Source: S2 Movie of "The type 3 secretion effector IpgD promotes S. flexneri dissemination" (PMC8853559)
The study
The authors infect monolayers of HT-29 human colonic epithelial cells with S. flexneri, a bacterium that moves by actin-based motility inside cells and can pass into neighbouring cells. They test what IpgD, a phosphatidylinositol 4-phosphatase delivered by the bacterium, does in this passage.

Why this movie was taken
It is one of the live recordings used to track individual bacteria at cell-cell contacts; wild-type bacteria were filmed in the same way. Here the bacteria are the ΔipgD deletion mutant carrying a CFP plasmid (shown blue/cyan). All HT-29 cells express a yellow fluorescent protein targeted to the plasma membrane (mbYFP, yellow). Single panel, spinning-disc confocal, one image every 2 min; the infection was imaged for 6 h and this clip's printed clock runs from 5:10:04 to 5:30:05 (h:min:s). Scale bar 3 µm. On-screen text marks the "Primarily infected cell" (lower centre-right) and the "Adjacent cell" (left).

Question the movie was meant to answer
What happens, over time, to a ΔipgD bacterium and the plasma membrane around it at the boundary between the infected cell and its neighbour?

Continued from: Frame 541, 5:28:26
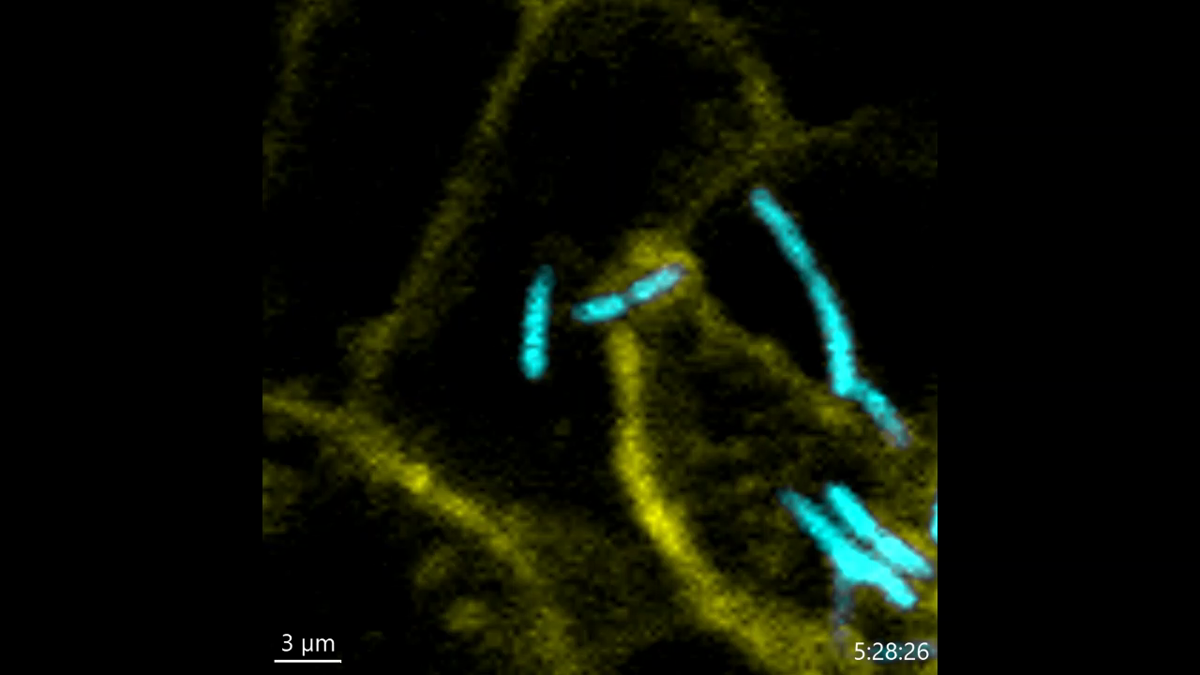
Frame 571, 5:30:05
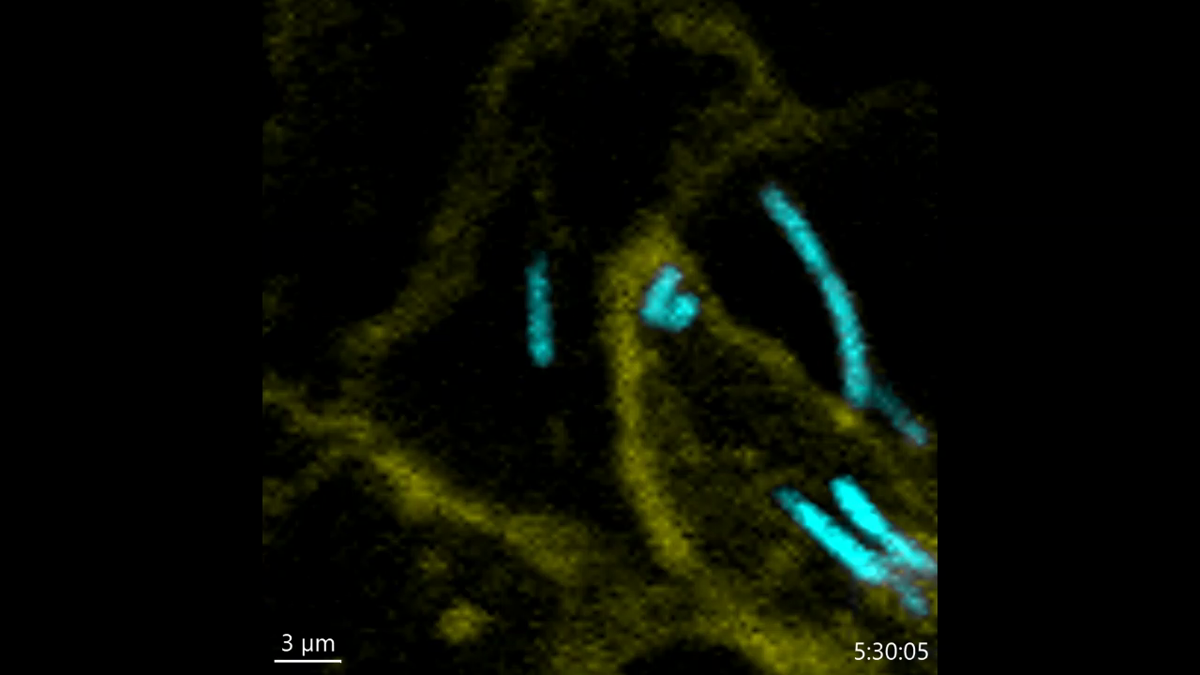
The protrusion has now fully retracted, and the ΔipgD bacterium is back inside the primary cell, so this attempt at spread has failed. The mbYFP border runs unbroken from the lateral membrane to the three-cell corner, closing the opening the rod straddled, and the whole bacterium lies on the primary cell's side. Its centre moved about 2 µm in roughly 100 s, and its outer end about 3 µm, so the final step sped up, probably once the wide part of the cell pair cleared the opening.

The two units, each 2–2.5 µm, are folded into a V at the septum. The inner one stays near its former position, so the outer one probably swung in behind it as the membrane flattened. No rim encloses them on the cytosolic side, as expected for a bacterium returned to the cytosol.

The second rod stays in the neighbour, and its mbYFP edge is now barely above background. Compared with its clear sleeve at 5:10, this suggests that its membrane has been breached or shed, although its CFP also dims in this frame, so a move out of focus contributes. Failure to resolve the protrusion is the likeliest reading for the returned bacterium, but wild type is needed to tie it to IpgD.

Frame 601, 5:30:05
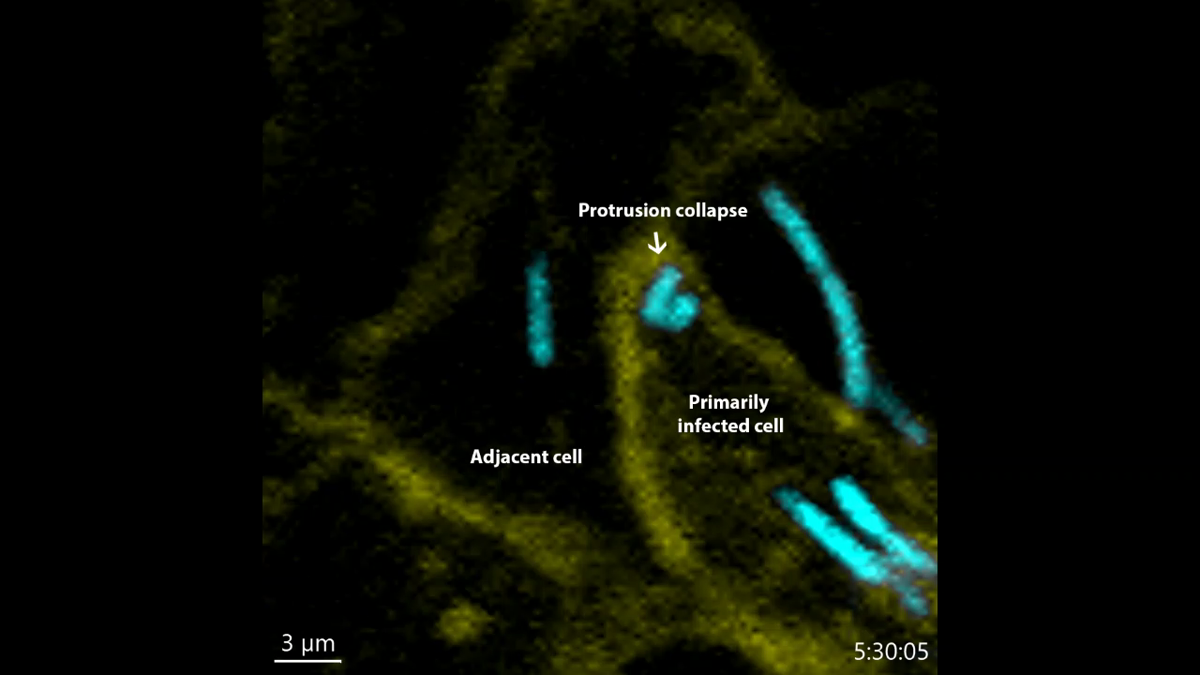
Nothing in the system has changed: this is the same moment, 5:30:05, with the authors' labels added. They mark the ΔipgD bacterium at the three-cell corner as "protrusion collapse", which supports reading its return as the membrane tube folding back into the primary cell rather than a free bacterium turning round. The folded pair sits just inside the apex of that cell, under a broad mbYFP cap that may include membrane reabsorbed from the tube, although an obliquely cut border would look similar.

Taken together, the protrusion elongated by 5:16–5:18 and took about 12 minutes to collapse, with no closed vacuole resolved around this bacterium. Without IpgD, it could therefore still push into its neighbour but did not become sealed off there. Collapse alone does not prove a mutant defect: in HT-29 cells 13 of 60 wild-type protrusions also collapsed (PMC4236203). In other work IpgD depletes PI(4,5)P2 and is credited with lowering actin at the protrusion membrane, which favours resolution (PMC9647168); this movie has no lipid or actin reporter to test that.

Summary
*Shigella* spreads between epithelial cells by pushing from the infected cell into a neighbour with an actin tail (known from other work). The host membrane forms a protrusion, which must be severed into a vacuole and then lysed. Here ΔipgD bacteria still move: a rod probably reached the three-cell corner by 5:12. At 5:14 a rod lay in an mbYFP-edged protrusion about 6 µm long, and by 5:16 its far pole was about 14 µm from the corner, an advance of about 4 µm/min, with a continuous membrane tube behind it. It stalled at the neighbour's far side at 5:18. By 5:20 the tube had shortened and the rod was back near the corner, at about 3.5 µm/min. It then crept inward, from about 1.3 to 0.5 µm/min or less, and straddled the border between 5:24 and 5:28. By 5:30 it lay folded inside the primary cell behind an unbroken border. Membrane tension probably drove the return, but force and actin were not measured. A second rod, already wrapped in membrane at the start, remained in the neighbour while its mbYFP edge faded.

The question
The ΔipgD bacterium pushes a membrane protrusion into the neighbour, but the protrusion collapses over about 12 minutes and returns it to the primary cell. The movie answers this clearly for the outcome and only partly for the steps. Elongation is best seen at 5:14–5:16, the stall at 5:18, retraction at 5:20–5:28 and collapse at 5:30. No closed vacuole was resolved around this bacterium, which suggests that scission failed, although one optical section every 2 min could miss a brief or out-of-plane one. Its identity before 5:14 is inferred; from 5:14 on, the second rod stays near its place, and the authors' labels follow the other. In the paper's wild-type movie, bacteria stay sleeved in the neighbour for tens of minutes and one ends free in a vacuole escape. But 13 of 60 wild-type protrusions in HT-29 cells also collapsed (PMC4236203), so one event cannot show how often loss of IpgD causes it. In the paper's companion ΔipgD movie, cortical actin gathers on a stalled protrusion before it collapses; that may have happened here but is not labelled.

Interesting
1. The second rod never follows the retraction. At 5:10 it has a clear mbYFP sleeve longer than itself, like the wild-type vacuole; by 5:24 the edge is about a third as strong although its CFP is brighter, and at 5:30 it is nearly gone, while ordinary borders keep most of their signal. It may be a mutant that spread and was losing its vacuole, making IpgD helpful rather than essential. Confidence is high that it began membrane-wrapped, low to moderate that it escaped. Volumetric tracking from entry, with a vacuole-lysis reporter such as galectin-3, would test this.

2. Retraction is fast, then almost stalls at the three-cell corner, then quickens as the rod passes inside; the borders' own movement is too small to explain the pattern. The junction may act as a narrow gate holding the protrusion's neck. Confidence is low to moderate, given 2-min sampling. Faster imaging with a tricellulin marker and actin reporter, plus myosin inhibition, could separate gating from fading propulsion.

3. The retracting rod shows a mid-length constriction, then bends there, suggesting division within the protrusion. A chain of about 12 µm in the third cell is itself edged by mbYFP and barely advances, so it may be dividing while trapped in membrane, as reported for secretion-deficient *Shigella* in vacuoles (PMC4236203). Confidence is moderate for septation and for the membrane edge, and low for the consequence. FtsZ and vacuole markers, with length-matched wild type, would test it.

